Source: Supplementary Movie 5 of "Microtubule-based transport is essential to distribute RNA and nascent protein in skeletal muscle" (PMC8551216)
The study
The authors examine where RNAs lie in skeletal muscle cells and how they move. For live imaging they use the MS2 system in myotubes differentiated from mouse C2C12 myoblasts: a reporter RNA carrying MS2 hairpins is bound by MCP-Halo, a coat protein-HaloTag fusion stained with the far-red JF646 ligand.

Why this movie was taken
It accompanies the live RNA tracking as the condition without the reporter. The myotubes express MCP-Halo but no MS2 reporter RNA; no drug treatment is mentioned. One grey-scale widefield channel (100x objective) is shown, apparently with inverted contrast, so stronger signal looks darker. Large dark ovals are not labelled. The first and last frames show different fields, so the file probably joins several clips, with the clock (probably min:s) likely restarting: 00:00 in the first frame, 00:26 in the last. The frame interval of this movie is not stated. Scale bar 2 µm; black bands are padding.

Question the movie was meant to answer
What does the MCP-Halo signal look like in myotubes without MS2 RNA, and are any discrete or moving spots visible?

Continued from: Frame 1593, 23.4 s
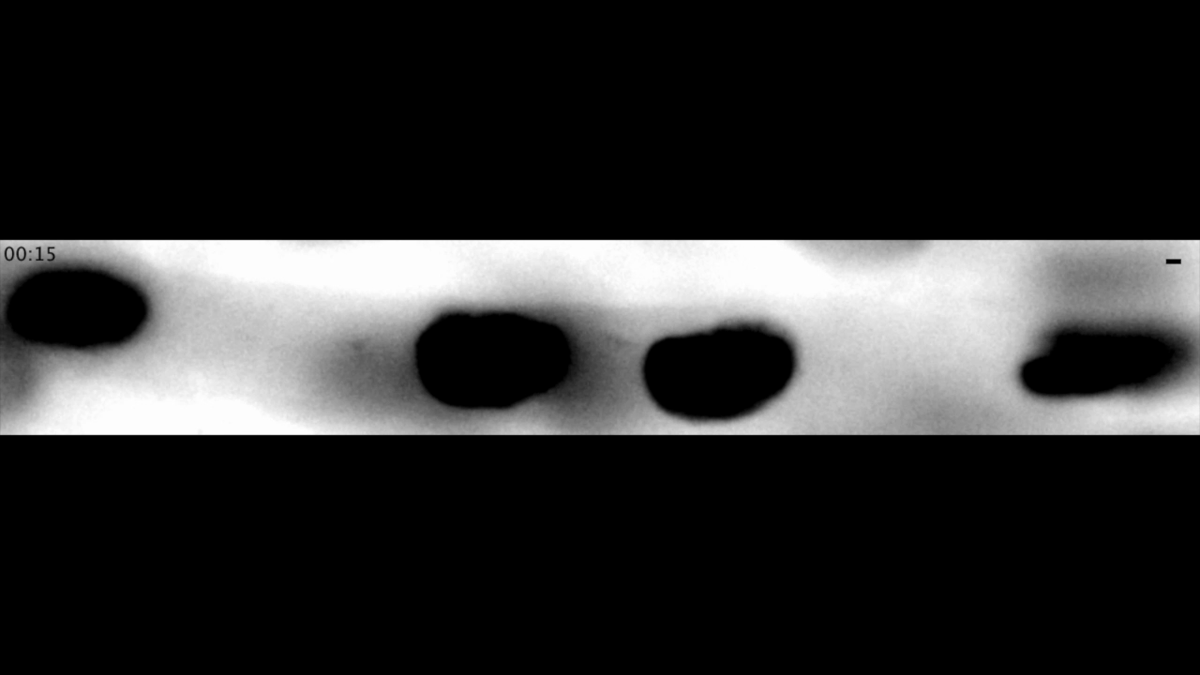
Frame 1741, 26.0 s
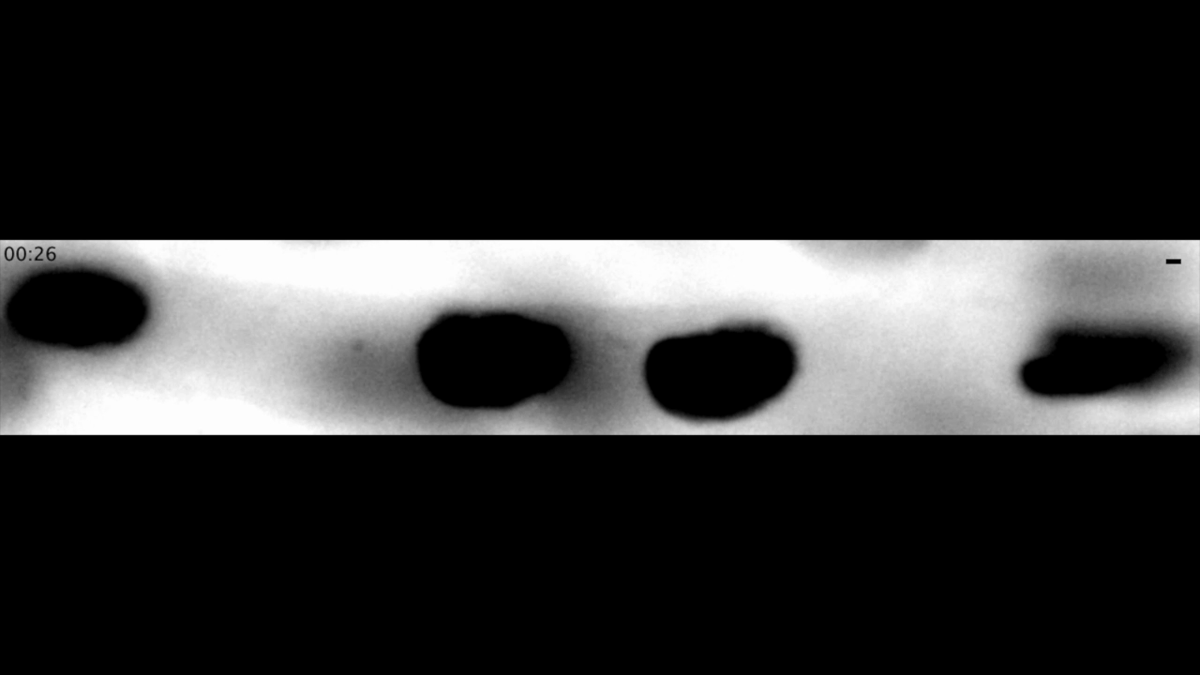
The third myotube ends in nearly the same state, with one slow traveller. From 00:15 to 00:26 the faint moving spot advances about 1 µm more toward the patch beside the central nucleus, for a total of about 2.5 µm, although it becomes hard to follow for moments. Its steady direction fits slow transport better than free diffusion, but at this contrast the reading is less secure than it would be for a bright particle.

The small MCP-Halo concentration beside the central nucleus persists within about 0.1 µm while the surrounding grain reshuffles. Over the whole 26 s clip, even a slowly diffusing body (0.01 µm²/s) would probably wander about 1 µm, so this one is probably tethered or caged, as a resting lysosome or an aggregate might be.

The nuclei keep their strong label and shape, so the two pools remain separate, although saturation still hides their interiors.

Across three cells, MCP-Halo without hairpin RNA is mostly dispersed, with faint static accumulations in each and one slow, directed spot in each of the second and third.

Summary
A myotube is a syncytium whose many nuclei supply RNA to one shared cytoplasm. In the MS2 system, several MCP-Halo molecules gathering on a hairpin-bearing RNA should make it stand out above the unbound pool. These three myotubes lack that RNA, and MCP-Halo settles into two main pools: a cytoplasmic haze and a far stronger nuclear pool, probably kept by import or retention. A small remainder sits in faint spots.

The first myotube (0 to just before 6 s; clock 00:00 to 00:26) holds about 18 faint concentrations that keep their places, and no travelling spot is seen. The second (10.2–15.9 s; clock 00:00–00:26) has two strongly labelled nuclei. Beyond the complete one, a single faint spot moves about 2.6 µm away from it, fastest at about 0.2 µm/s, then stalls. The third (20.2–26.0 s; clock 00:00–00:26) has four strongly labelled presumed nuclei, static patches beside a central one, and a still fainter spot that creeps about 2.5 µm toward that nucleus. The haze fades slightly and the saturated nuclear cores recede, probably through JF646 bleaching, but the pools otherwise hold steady.

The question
Without MS2 RNA, MCP-Halo is mostly dispersed in the cytoplasm and concentrated in nuclei. Discrete spots are not wholly absent. Static ones occur in the first myotube (0.0–6.0 s), faintly in the second (10.2–15.9 s) and in the third (20.2–26.0 s), and one slow mover appears in each of the second and third. Nearly all are so faint that they emerge only when followed or averaged over time.

Two reporter-expressing myotubes from the same study's tracking movie look very different: about 75 to 95 compact spots stand out in a single frame, each about 0.4 µm wide and typically 30 to 45% above the haze. By the same criterion these controls show no more than two per frame, and their movers are broader (about 0.7 µm) and weaker (6 to 13%). So the many bright, compact reporter spots are not explained by free coat protein, but a rare faint spot, even one that moves, could be. Display settings and MCP-Halo levels may differ between the movies, saturated nuclei could hide spots, and in the first myotube's coarser grain a mover as weak as the third's would be missed.

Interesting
First, two spots move slowly in one direction without reporter RNA. They could be vesicles or lysosomes carrying coat protein or dye, or small assemblies of MCP-Halo; the unmodified MS2 coat protein self-assembles into 26 nm particles (PMC12440990), but whether this fusion can is not known here. I am confident of the movement in the second myotube, fairly confident in the third, and unsure of the cause. A lysosome marker, nocodazole in cells without reporter, and dye-only cells lacking MCP-Halo would separate these.

Second, MCP-Halo stays strongly nuclear without its RNA target. Many MS2 designs add a nuclear localization signal to clear the cytoplasm (PMC6913125); retention is the alternative. I am confident of the enrichment, but not of its cause. Photobleaching one nucleus and tracking recovery, with and without the signal if the construct has one, would measure import; a DNA stain would confirm nuclear identity.

Third, the static spots could be label in lysosomes, aggregates, out-of-focus structures or, in the first myotube, dye on the glass. I am confident that they persist, but unsure what they are. Z-stacks and dye-only controls would show their depth and whether they need MCP-Halo.

